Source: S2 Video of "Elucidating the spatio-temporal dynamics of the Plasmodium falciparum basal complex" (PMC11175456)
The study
The authors use expansion microscopy and live imaging to study the basal complex, the ring-shaped cytokinetic structure used when a blood-stage malaria parasite (schizont) divides into 16–36 daughter cells (merozoites) inside a red blood cell. Each forming merozoite has its own basal complex ring. They ask how proteins of the ring are arranged in space and time.

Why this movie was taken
It follows two basal complex proteins in a live, late-stage schizont. The parasite line carries PfCINCH-mScarlet (magenta), an abundant basal complex protein used as the ring marker, and PfSLACR-mNeonGreen (green), a second basal complex protein. No drug treatment is described. Left panel: merge; middle: PfCINCH only; right: PfSLACR only. It is a 3D rendering of Airyscan confocal z-stacks. The caption says one stack every 3.5 min for 3 h (the methods say every 3 min over 2.5 h); each time point is shown for 0.5 s, so movie frames repeat. Scale bar 1 µm.

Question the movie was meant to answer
How do the distribution and brightness of PfSLACR change over time, across the parasite and in individual merozoites, compared with PfCINCH?

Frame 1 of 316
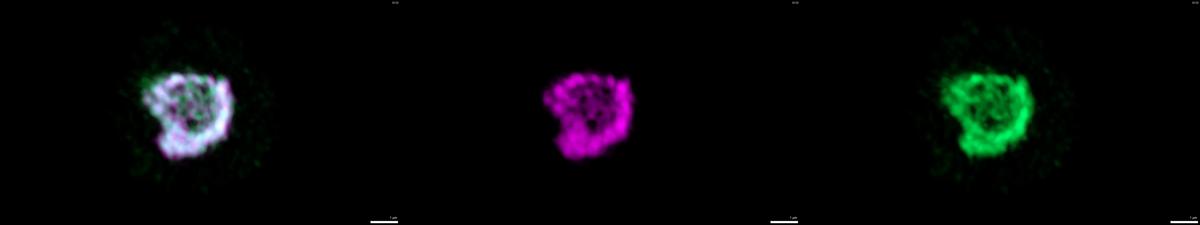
This schizont is building its daughters inside one red blood cell, and PfCINCH and PfSLACR mark the machinery that will separate them. During segmentation, each merozoite grows from its apical end, around a nucleus and a set of organelles, as its inner membrane complex and plasma membrane extend. The basal complex rides the leading edge of that growth. Other work shows that the ring forms apically, widens as it moves basally, then contracts at the base (PMC10727503), from about 1 µm to 0.1–0.2 µm across during the last two hours (PMC10317984). Parasites lacking PfCINCH segment abnormally, so it makes a functionally meaningful ring marker. The experiment asks whether PfSLACR keeps a constant relationship with PfCINCH or changes in amount and position as the rings mature.

At the start both proteins are already abundant and largely share the same structures. They form a crowded meshwork about 3 µm across, with dark gaps that are probably ring lumens and a dense rim where rings seem to overlap in projection. Neighbouring rings cannot be cleanly separated. In a longer recording of the same line, wide rings are resolved one by one in an array 5–6 µm long and crowd into a thick band only once it has drawn in to about 4 µm. This smaller, thick-rimmed array is therefore probably past the widest stage, with contraction already under way. Small areas favour one protein, but a single time point cannot show whether that is real segregation. The faint PfSLACR speckle outside may be background.

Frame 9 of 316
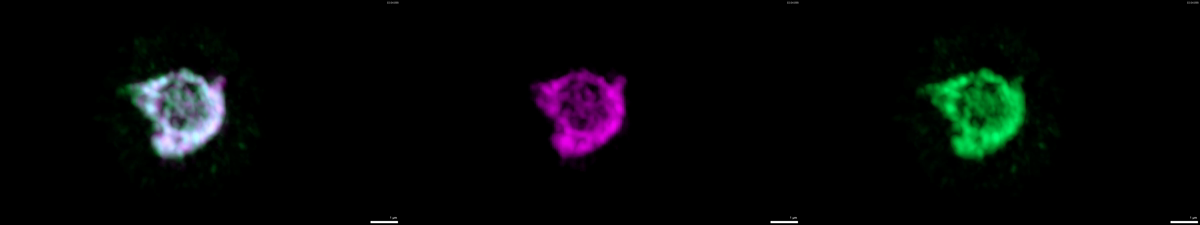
The ring array shifts and deforms between the first two time points, about 3 min apart, without any visible ring completing contraction. The nascent merozoites carrying these rings are probably repositioning against each other as their membranes extend, and the rings, sitting at the growing edges, are carried along. One flank of the array is drawn out into a point, a small projection appears on the opposite shoulder, and the rim around the central gaps looks smoother. A slight rotation of the whole schizont could produce part of this.

PfSLACR and PfCINCH follow the same new outline at similar brightness, which supports their belonging to one moving assembly. The pointed flank ends in mostly PfSLACR and the opposite projection in mostly PfCINCH, but such opposed fringes could come from motion or misalignment between channels, so they are not yet evidence of segregation. Neither protein shows clear loss or recruitment so far.

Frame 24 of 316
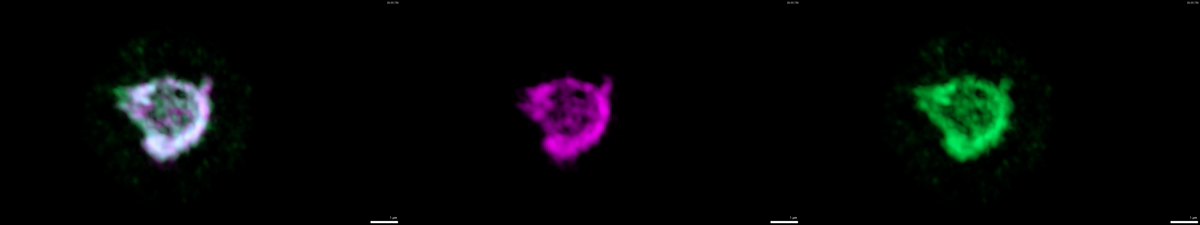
The basal complex rings keep rearranging as a connected array over this single time step of about 3 min, with no sign of a daughter being cut off. The pointed flank and the shoulder projection both persist, so they are probably real rings or ring edges of outlying merozoites rather than momentary distortions. The array has drifted and looks slightly more compact. The rim next to the projection is thinner, and small gaps between strands inside the array have changed shape. Early tightening of rings could do this, but so could a tilt of the schizont that shows them more edge-on, and one small step cannot decide.

PfSLACR still follows PfCINCH along the rim at similar brightness. The projection now contains more PfSLACR than before, but still only about three quarters of the amount, relative to PfCINCH, that the array carries on average. The bias is weaker, not gone. The pointed tip remains PfSLACR-rich, and the interior has a few PfCINCH-rich patches. These differences are near the resolution limit, so the two proteins still behave largely as one assembly.

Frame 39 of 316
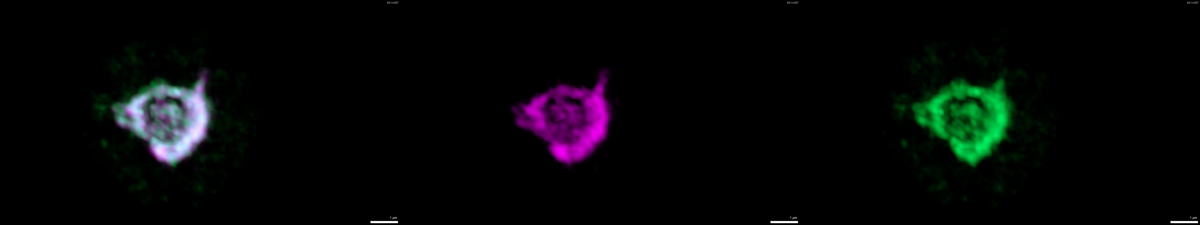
The rings settle into a rounder arrangement in one imaging step, with little true compaction, since the array's outline loses only about 3% of its area. The drawn-out flank shortens into a blunt lobe, and a dark curved gap now separates the thick outer band from a patch of finer strands inside it. At roughly 3 µm across, the outer band is too large to be one merozoite's ring. It is more likely many rings seen edge-on around a shared centre, perhaps the residual body, with rings facing the viewer making up the inner patch. Some of the dark gaps I called ring lumens may therefore be spaces between rings. Basal movement of the rings could produce this rearrangement, but so could tilt, and the rendered view itself turned by about 10 degrees before the new stack appeared. No individual ring is seen closing.

PfSLACR still follows PfCINCH around most of the band. The flank tip, earlier PfSLACR-rich, now contains both proteins, whereas the projection has lengthened and its tip is again mostly PfCINCH. These shifting biases do not yet show lasting separation or loss.

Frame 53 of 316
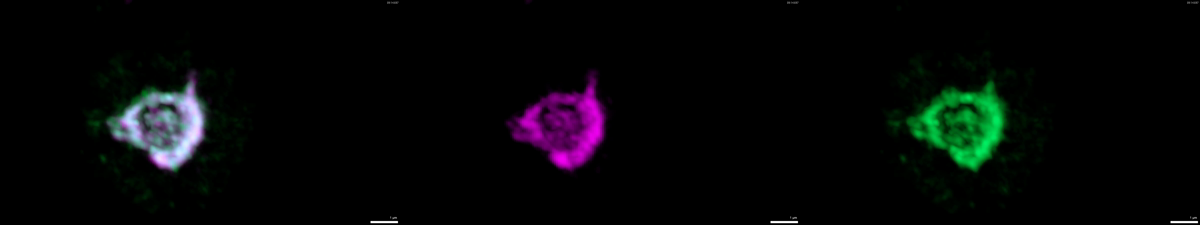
The basal complex rings do not visibly remodel here. The array swings by about 8 degrees as one body, and the PfSLACR speckle outside keeps its pattern and turns with it. Random background would differ in a newly acquired stack, so this is one time point turned by the 3D rendering, and the schizont itself has not moved. The outer band, the curved gap, the inner patch of strands, the blunt flank and the shoulder projection all keep their relative places, and no ring closes.

PfSLACR and PfCINCH also keep the same brightness and the same local balance, with a PfCINCH-rich projection tip and part of the opposite lobe, and thin PfSLACR fringes outside the band. As the same measurement seen from a slightly different angle, this neither confirms those biases nor shows how firmly the merozoites are held together. It does mean that part of the earlier shape changes came from the changing view.

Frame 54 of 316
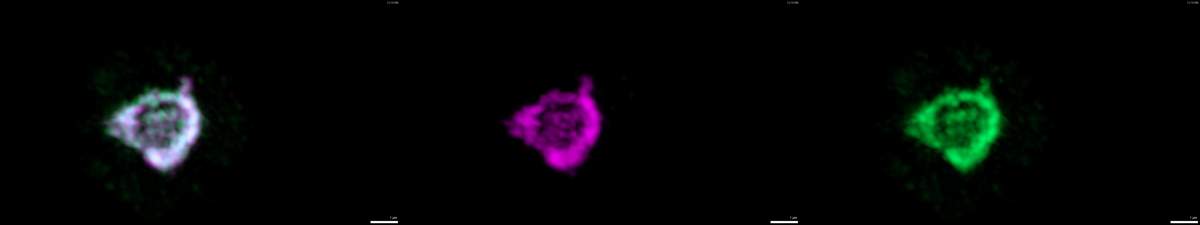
The rings flex locally within an array that otherwise keeps its form, so the individual daughters still have some freedom to move while joined. In this single step of about 3 min, the shoulder projection shortens and bends into a hook, and the blunt flank tapers to a point again. A rigid turn of the whole schizont would not easily bend the projection, so that ring or ring edge is probably flexible or tilting on its own. Inside the band, the strands become finer and more broken and the dark gap less continuous, perhaps because different rings now face the viewer. The flank's return to a point shows that its earlier blunting was not lasting compaction, and no ring closes.

PfSLACR and PfCINCH still share the band at similar overall brightness. The lobe I called PfCINCH-rich now contains both proteins almost throughout, so that bias did not stay with its structure, and stable segregation remains unsupported.

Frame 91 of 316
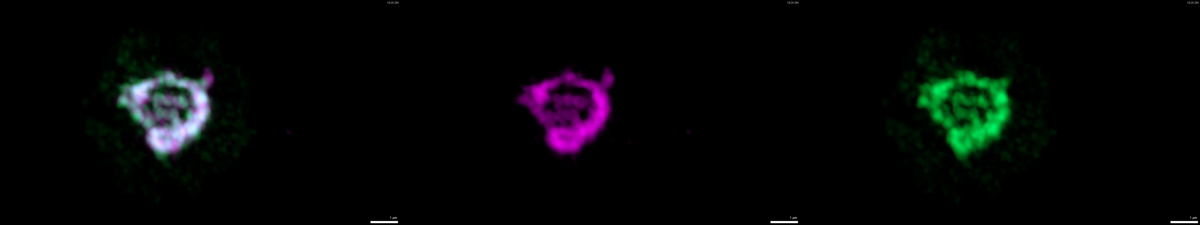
The ring array opens internally over these two time steps (about 6 min) while its outline shrinks by only about 6%, so the daughters are probably shifting into clearer positions while still joined. The outer band becomes thinner and beaded, and a dark gap widens between it and an inner patch of cross-linked strands. The lobe develops a mottled, loop-like outline about 1 µm across, a plausible size for one merozoite's ring turning toward the viewer. Thinning of the band fits narrowing rings, although the rendered view also turns, so tilt remains an alternative. No ring visibly closes.

PfSLACR becomes patchier around the band but stays with PfCINCH there, at an unchanged overall ratio. At the shoulder projection PfSLACR fades to almost nothing while PfCINCH persists. The projection has carried less PfSLACR than the rest of the array at each time point since it appeared, which makes a local difference credible. A channel offset is too small to explain it, but one weakly labelled structure cannot show programmed loss.

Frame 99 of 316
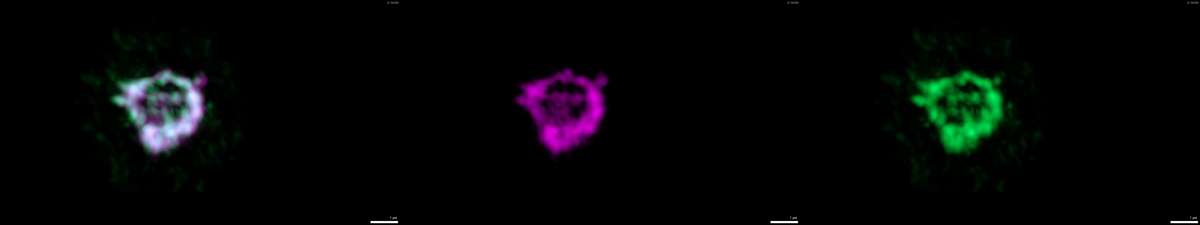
The rings hold the opened arrangement over this single step of about 3 min, so the gap between outer band and inner patch is a lasting feature rather than a momentary tilt. The daughters still move as one group, with small local adjustments. The shoulder projection retracts into a short knob, while the opposite flank divides more clearly into two fine points, probably ring edges of neighbouring merozoites. The lobe keeps a faint loop but broadens into the band, and neither it nor any other ring visibly narrows to closure.

PfSLACR and PfCINCH remain together around the band at similar brightness. PfSLACR is visible again on the inner side of the knob, yet the knob still holds less than half the array's average amount relative to PfCINCH, so its shortage of PfSLACR fluctuates but persists. PfSLACR now fringes the pointed flank and PfCINCH the opposite edge, while below the lobe a PfSLACR fringe has given way to PfCINCH. Those thin, changing fringes suggest movement between channel exposures more than protein segregation.

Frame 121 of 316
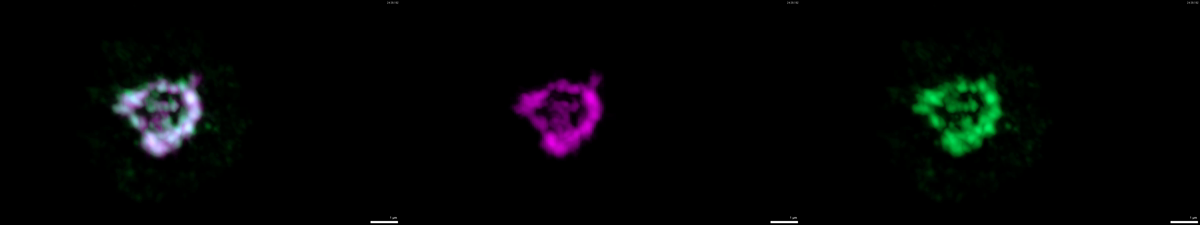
The rings resolve into more separate units in one step of about 3 min, so the daughters' basal ends are probably spacing out while the group stays joined. The smooth arch of the band beside the projection breaks into beads about 0.3 to 0.4 µm wide, and the inner patch gathers into a short row of spots with wider dark gaps around it. The array stays roughly 3 µm across. Each bead could be a narrowing ring, a ring edge seen end-on or a denser stretch of ring, and no open ring is seen shrinking into one. The lobe, by contrast, fills in and loses its loop, which could be tilt.

PfSLACR and PfCINCH both become beaded, so the assembly reorganises together, without clear overall loss of either. The projection lengthens again with a PfCINCH-rich tip, and a PfCINCH-rich patch persists beside the inner row. A uniform channel offset would not readily explain that tip, since PfSLACR fringes the neighbouring band on the same side; local differences in amount therefore remain possible.

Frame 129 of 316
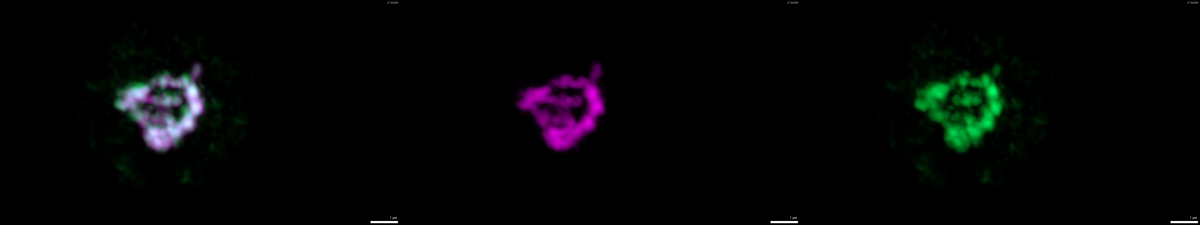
The basal complexes stay linked in one array about 3 µm across over this single step, adjusting locally rather than contracting. The inner row of spots persists and now joins the pointed flank through a PfCINCH-rich bridge, leaving dark gaps on either side. The beads along the arch partly merge again, so the separation I described there was not lasting spacing-out of the daughters. The lobe regains a faint paler centre; a ring tilting back toward the viewer could explain this without any change in diameter. No ring visibly closes.

The shoulder projection changes most: it straightens and ends in a small bulb on a thin, dim neck. It may be the edge of an outlying merozoite's ring, with its connection out of view or weakly labelled, so this is not evidence of abscission. PfSLACR reaches the bulb, at about two thirds of the array's average amount relative to PfCINCH, so the projection remains PfCINCH-rich. Elsewhere PfSLACR still accompanies PfCINCH without clear overall loss.

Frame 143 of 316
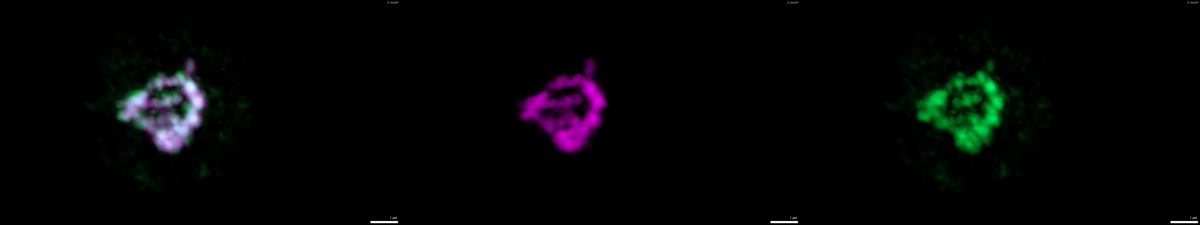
The basal complex rings show no real remodelling over this interval, which displays a single time point. The whole array swings by about 14 degrees as a rigid body, smoothly, and even the faint PfSLACR speckle outside turns with it, so the turn comes from the 3D rendering and not from the schizont. The bulb of the shoulder projection, the beaded arch, the inner row and the pale-centred lobe all keep their spacing, and no ring narrows.

PfSLACR and PfCINCH keep the same brightness and the same local biases, including the PfCINCH-rich bridge and the PfSLACR fringes. Their persistence here is therefore not independent evidence of stable segregation, and the interval says nothing about whether the merozoites are physically held together.

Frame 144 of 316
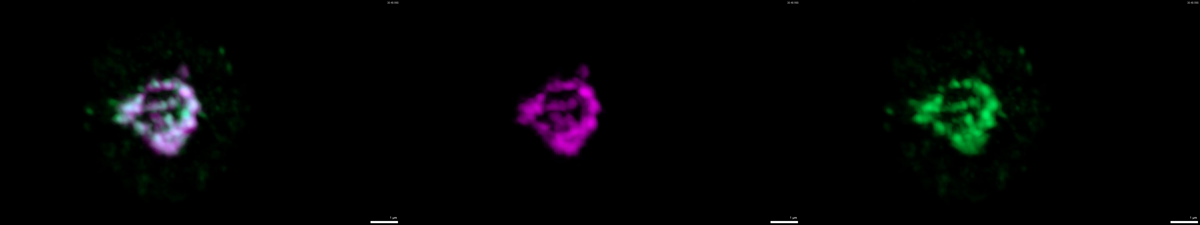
The basal complex rings make another small local adjustment while the array keeps its size of about 3 µm and no ring closes. The speckle outside is redrawn here, which marks a new stack, so these changes span one step of about 3 min. The shoulder projection shortens and dims while the arch below it stays beaded, and the inner row of spots still crosses the gap. Seen again in an independent stack, that row is probably a real set of ring edges. The lobe broadens but keeps its faint pale centre, so it has not visibly narrowed.

PfSLACR begins to fall behind PfCINCH, most clearly in the lobe. Total PfSLACR drops by about 11% in this step against 3% for PfCINCH, and in the lobe its amount relative to PfCINCH falls from 0.92 to 0.79 while the flank holds at about 1.15. An area this broad is beyond any channel offset, so some rings may be starting to lose PfSLACR, though one step cannot separate this from fluctuation. The projection also loses most of its PfSLACR again. The PfCINCH-rich bridge to the flank now contains both proteins, so that bias was brief. A PfSLACR-rich spot brightens on the band's inner edge, where a weaker one already lay; isolated puncta outside the array mean that background may contribute.

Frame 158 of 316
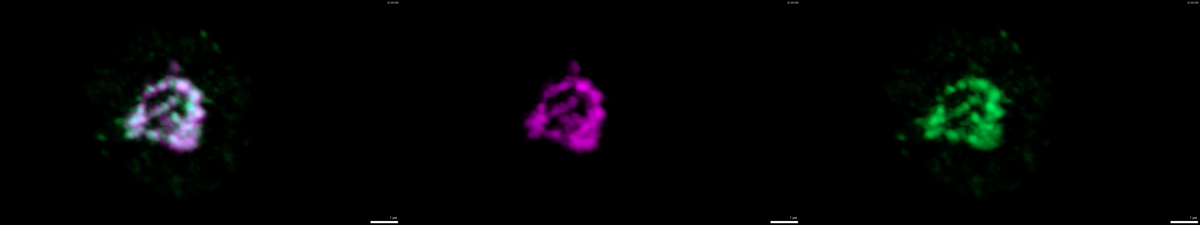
The basal complex rings do not visibly remodel here. The array swings smoothly as one body, and the PfSLACR speckle outside keeps its pattern while turning with it, so this is again one stack turned by the 3D rendering, not the schizont moving. The beaded arch, the inner row of spots, the shoulder projection and the broad lobe keep their relative places, and no ring narrows.

PfSLACR and PfCINCH also hold their brightness and local balance. The PfSLACR-rich spot on the band's inner edge, the PfCINCH-rich projection and the PfSLACR-poor lobe all persist, but as the same measurement seen from slightly different angles, so this adds no new support for lasting differences. The turn is mostly in the plane of view and barely changes how far each ring is tilted. It therefore cannot settle whether the inner spots are narrow rings or ring edges, and it says nothing about the pace of division.

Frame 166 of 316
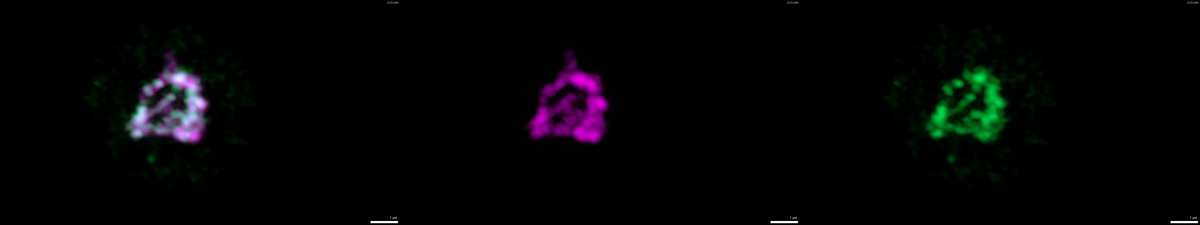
The basal complex array draws in slightly over one step of about 3 min, and its elements resolve more cleanly, though no open ring is seen closing. The pointed flank shortens to a rounded spot, the lobe becomes smaller, and dark gaps separate the beads along the arch. Narrowing rings or converging basal ends could do this, and the outline has now lost about a quarter of its area since the start, a slow trend that tilt or focus alone would not readily produce. The inner row of spots now reads as a nearly continuous strand reaching the flank, so it is more likely a ring edge seen side-on than a set of separate closed rings.

PfSLACR continues to fall relative to PfCINCH, by about 13% in total against 2%. The loss is uneven: the lobe drops to about two thirds of its PfCINCH level, while the flank still carries about as much PfSLACR as PfCINCH. The surrounding PfSLACR speckle dims by a similar fraction, so part of the fall could be acquisition or bleaching, but neither would spare the flank, and the lobe is too broad for a channel offset to explain. The bright inner-edge PfSLACR spot is gone, which favours a transient or background punctum, and the lengthened projection contains mostly PfCINCH, as in earlier stacks.

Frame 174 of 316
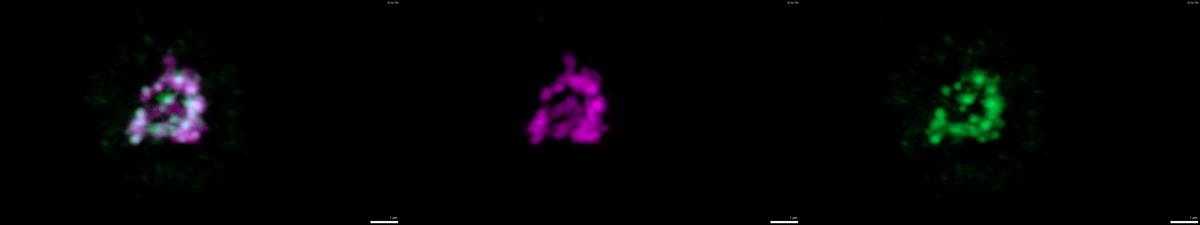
The basal complexes now show a clearer local mismatch between the two proteins, while the array keeps its size over one step of about 3 min. In the interior, the PfSLACR strand that reached the flank is replaced by a bright cluster with a small spot beside it. PfCINCH is weak at that cluster but fills a patch just below, where PfSLACR is faint. The PfSLACR cluster could be local enrichment, or rings may have shifted between the two channel exposures. The strand's break-up also weakens my reading of it as one side-on ring edge.

Along the band PfSLACR becomes more beaded, and at the lobe it splits into small, dimmer spots while PfCINCH stays strong. Total PfSLACR falls by a further 10% while PfCINCH does not fall, and on the PfCINCH-labelled structures PfSLACR is now about three quarters of PfCINCH where it began slightly higher. PfSLACR is therefore probably leaving the rings before PfCINCH, further along on some than on others, since the flank keeps relatively more. The projection stays PfCINCH-rich in this new stack, with about a third of the array's average PfSLACR share, which supports a real difference there. No open ring visibly closes, so the beads cannot be taken as contracted rings.

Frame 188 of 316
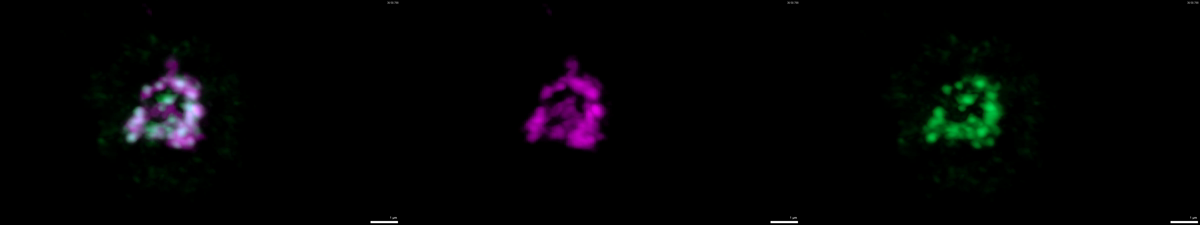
The basal complex rings do not visibly remodel here. The array turns smoothly by a few degrees, and the PfSLACR speckle outside turns with it in an unchanged pattern, so this is again one stack rotated by the 3D rendering. The arch beads, projection, flank and lobe keep their spacing, and no ring narrows, so the interval says nothing about the pace of division.

The mismatch between the proteins also holds, with the PfSLACR-rich cluster still above the PfCINCH-rich patch, but this is the same measurement and not confirmation. Its geometry is still informative: at neighbouring edges of the array, PfSLACR dominates the flank tip while PfCINCH dominates the lobe's margin. A single uniform channel offset would not easily produce both, so rings may differ in PfSLACR content, or may have moved unevenly between channel exposures. Only a new stack can test whether the weak PfSLACR at the lobe and projection continues as ring-by-ring loss.

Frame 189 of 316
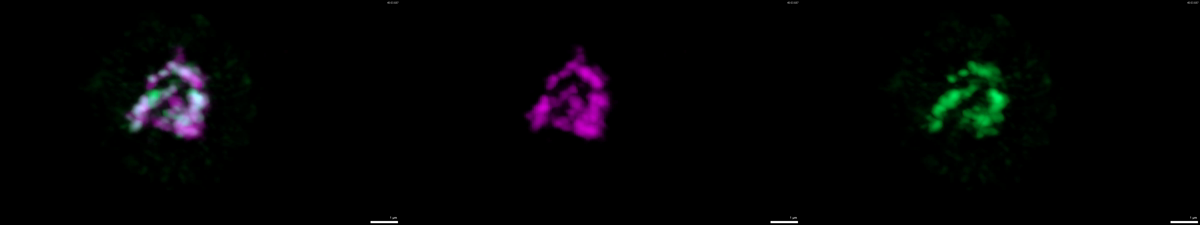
The basal complex rings rearrange within a still-joined array over one new step of about 3 min, and the imbalance between the proteins partly survives. PfSLACR stays nearly absent from the shoulder projection and weakens further along the lobe's outer margin, to about half of PfCINCH, while the flank keeps nearly nine tenths. Repetition in an independent stack makes a real local shortage of PfSLACR likely.

The interior mismatch does not last. The PfSLACR-rich cluster gives way to a strand containing both proteins, which reaches the flank again and ends there in a new PfSLACR-rich spot. Between flank and lobe, a stretch that held both proteins becomes PfCINCH-rich. The overall balance is unchanged in this step, so the decline pauses while its distribution becomes more uneven. That fits PfSLACR leaving some rings first, although ring movement between channel exposures could still account for the smallest mismatches.

The array keeps its size and no ring visibly closes. Merozoite orientation cannot be read from these markers here, so which parts of the array are basal edges is unknown.

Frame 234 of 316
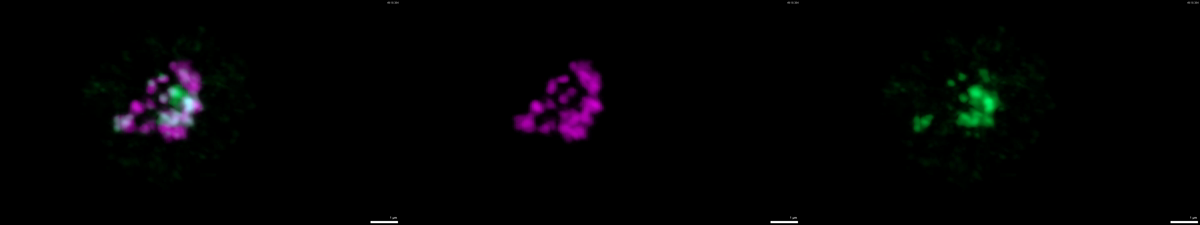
PfSLACR now leaves much of the basal complex array while PfCINCH stays, over three new stacks (about 9 min). The sharpest rearrangement comes in the first step, when the continuous PfSLACR strand along the flank breaks into small spots and its signal along the arch shrinks. By the last stack, PfSLACR is only a small patch at the flank tip and a few dots on the arch, although PfCINCH still marks both. Total PfSLACR falls by about 37%, PfCINCH by about 19%. Channel offset cannot readily explain so broad a loss, and bleaching alone should not spare the opposite interior, where PfSLACR remains as bright as before. This strengthens the case for ring-by-ring loss, whether by degradation or by PfSLACR being left behind. There is precedent: another basal complex protein, PfPPP8, is lost during contraction and is gone before egress while PfCINCH stays (PMC10317984).

One PfSLACR-rich, PfCINCH-poor cluster recurs in all three stacks, so it is more than random background.

PfCINCH meanwhile separates progressively into spots about 0.3 to 0.4 µm wide, and the projection merges into the band. Contracted rings are now more plausible than at frame 121, but no open ring is seen closing and no daughter is seen being cut off.

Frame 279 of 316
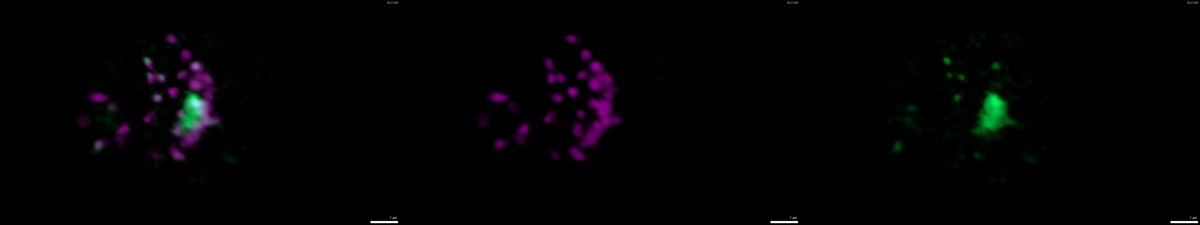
The daughters' basal ends now come apart. The PfCINCH array, about 3 µm across until now, spreads to nearly 5 µm over three new stacks (about 9 min). First the flank and the arch end stretch outward, then the flank splits into separate spots, and the largest dispersal comes in the last step. The spots move independently, so many merozoites have probably been cut free, each keeping a contracted PfCINCH remnant at its base. Closure itself stays unresolved, and a dense PfCINCH crescent on one side may hold daughters still joined or overlapping in projection. The spots stay within the area of faint PfSLACR speckle, so egress is not evident, although that speckle fades to about a third over the interval.

PfSLACR does not follow most of them. Roughly a quarter of the dispersed spots retain some, while the PfCINCH-poor cluster condenses into a mass about 1 µm wide beside the crescent. The mass does not gain signal; it holds a growing share because PfSLACR elsewhere keeps falling. This fits part of the PfSLACR being left behind, perhaps in the residual body, while the rest is lost. PfCINCH also dims in the last stack, from bleaching, movement during the stack or early loss.

